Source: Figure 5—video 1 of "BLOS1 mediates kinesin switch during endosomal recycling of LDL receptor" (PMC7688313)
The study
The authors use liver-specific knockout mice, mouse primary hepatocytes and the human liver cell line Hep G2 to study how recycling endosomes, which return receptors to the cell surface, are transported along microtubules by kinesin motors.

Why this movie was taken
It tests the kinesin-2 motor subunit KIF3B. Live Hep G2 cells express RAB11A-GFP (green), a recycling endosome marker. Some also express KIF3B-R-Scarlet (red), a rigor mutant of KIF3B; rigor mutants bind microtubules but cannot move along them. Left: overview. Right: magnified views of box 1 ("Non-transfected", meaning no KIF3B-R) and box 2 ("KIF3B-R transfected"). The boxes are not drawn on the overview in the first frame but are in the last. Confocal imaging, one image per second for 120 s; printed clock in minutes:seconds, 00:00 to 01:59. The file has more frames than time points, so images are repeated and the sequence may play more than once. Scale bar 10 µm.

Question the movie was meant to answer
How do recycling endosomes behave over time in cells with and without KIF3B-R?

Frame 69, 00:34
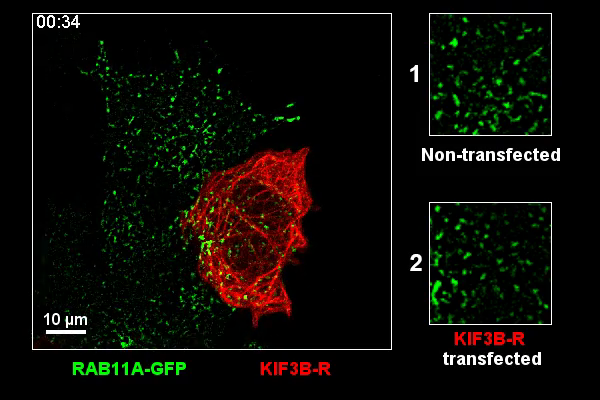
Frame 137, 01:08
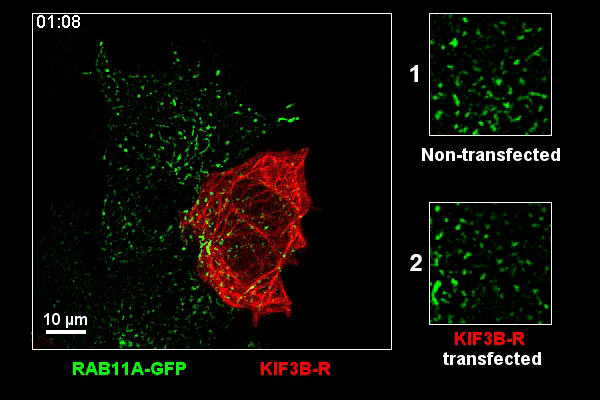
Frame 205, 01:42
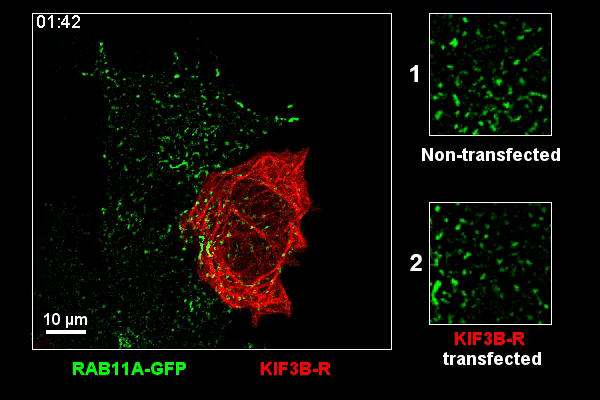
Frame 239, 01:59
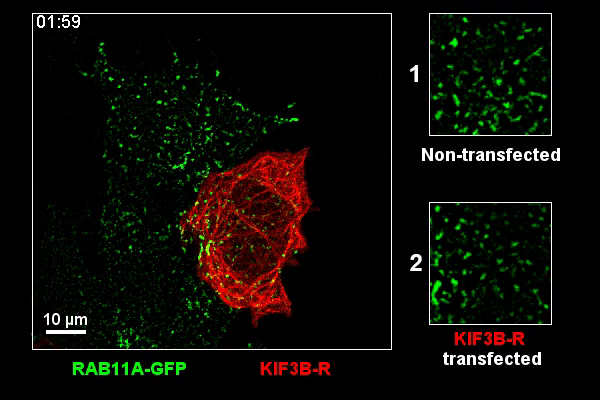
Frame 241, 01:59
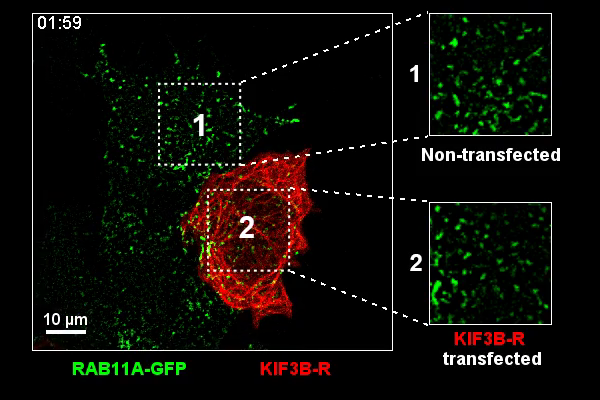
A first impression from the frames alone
A RAB11A tubule creeps along a heavily KIF3B-R-coated bundle, pauses at a junction and leaves on another filament. Seen: a compact endosome draws out from about 00:34 to 00:46. Its signal lies about 3 µm farther along the bundle by 01:08. It then sits compact where filaments meet, and from about 01:30 extends along a different, arching filament. The filaments hardly shift, so the membrane moves over them. Established knowledge: a rigor motor cannot step. Inference: another motor pulls while tethers or roadblocks create drag, and the junction lets the cargo change track. This argues against an absolute block. It is one endosome, and exchange with a neighbour at the junction cannot be excluded.

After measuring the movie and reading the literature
One recycling endosome inches across rigor-motor-coated microtubules
In one cell whose microtubules are coated with a motor that grips but cannot walk, most recycling endosomes hold still, but one stretches forward, lets go at the back, waits about 20 seconds where filaments meet, and does the same along a different filament.

The test that would tie this movement to the rigor motor did not support it. One-end-fixed stretching was detected about as often in the control cell (4 of 18 elongated tracks) as in the KIF3B-R cell (4 of 22). The detector also missed the known event, so the comparison is weak. What follows concerns one endosome in one cell.

KIF3B-R is a kinesin-2 subunit that grips microtubules but cannot step. In the cell expressing it, recycling endosomes are largely held in place: image correlation after 10 s is 0.83, against 0.52 in the neighbouring non-expressing cell, and 4.5% of 264 tracks against 14.2% of 351 travel more than 1.5 µm. That agrees with the authors.

The first reader's exception is real. A spot near the lower edge brightens at 32-36 s. From about 43 s its front extends along a thick red bundle while its rear stays fixed. By 51 s it is nearly 4 µm long and has reached the place where filaments meet. Between 57 and 72 s the rear follows. The endosome sits compact for about 20 s. At 90-92 s it extends along a different, arching filament, and at about 102-105 s its rear leaves the junction. The red filaments drift only about 0.4 µm, so the membrane moves over them, and none of 300 random routes of the same shape gave as large a rise in green.

Seen: two cycles of front extension and rear release, one pause, one change of filament. Untested: which motor pulls, what holds the rear, filament polarity, and whether KIF3B-R matters to it. Signal on the route falls during the pause and only partly recovers, so partial fusion or fission is possible. A full swap for another endosome is unlikely, because the trace is continuous and no neighbour is as bright.

The paper does not mention the event. Figure 5c shows two boxes over 12 s, neither on this route, and "most" anchored puncta allows exceptions. It reports related behaviour: KIF13A tubules moving in KIF3B-R cells, tips leaving on another track after KIF3A knockdown, and endosomes pausing at intersections. One of four other movies shows a KIF13A tip swinging between filaments, and none shows the same event. Purified multi-motor cargo can pass obstacles.

This is a sound single observation and a new case of a known kind. Counting stretch-and-release in many KIF3B-R and control cells would decide whether the rigor motor causes it.

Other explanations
1) Ordinary tubular recycling-endosome motility, with the held rear not due to KIF3B-R. For: one-end-fixed stretching is also detected in the control cell; the paper reports pausing and passing at intersections in normal cells. Against: motion is reduced in this cell, and elongated objects can persist longer (maximum 57 s against 13 s; 55 against 21 at the higher threshold), but many are static and crowded. About 60%; compatible with the best explanation.
2) Exchange with, or fusion to, a neighbour at the junction. For: route signal falls and partly recovers; dim static puncta lie along the bundle. Against: continuous kymograph trace; linked object thresholded mass about 1,900-3,560 from 65 to 100 s, no neighbour as bright. Full replacement about 7%; partial fusion or fission about 25%.
3) Bundle or stage carries the membrane. Against: drift about 0.4 µm, red lines near vertical. About 2%.
4) Membrane in the non-expressing neighbour above or below. For: single plane; the spot appears by brightening in place. Against: it follows two KIF3B-R filaments and turns where they meet. About 7%.
5) Red-to-green bleed-through. Against: green changes while red does not. About 1%.

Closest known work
Nearest, PMC7688313 (source, opened): reports pausing, switching and back-and-forth movement of REs or KIF13A tubules when kinesin-2 is lost or KIF3B-R is expressed. Left as new: one RAB11A endosome completing two stretch-and-release cycles and changing filament in a KIF3B-R cell.
PMC6783262 (opened at passages): purified motors and multi-motor cargo pass obstacles; cites rigor kinesin roadblocks; in vitro, no stretching membrane or track change in cells.
PMC9845747 (opened at passages): review of motor recruitment, coordination and tug-of-war on endosomes; no rigor KIF3B.
PMC9081326 (opened at opening passages): review of KIF13A on recycling endosomes; no such event in what was read.
PMC4021352 and PMC10662051 (abstracts only): motor tension on carriers; runs, pauses and reversals in vitro.
Bálint 2013, Bergman 2018 and Verdeny-Vilanova 2017, cited in the source for pausing and switching at intersections, did not come up in searches and were not read.

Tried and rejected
Bundle sliding or drift, random-route noise and bleaching and bleed-through were rejected. A control-cell comparison for one-end-fixed stretching was run and did not favour a KIF3B-R effect; its detector missed the known event. Point tracking splits stretching objects and gave no clean count. Two other candidate regions were too dim and crowded to call a second full cycle. Polarity could not be assigned. Not possible here: motor labels, KIF3B-R dose per endosome, many cells.

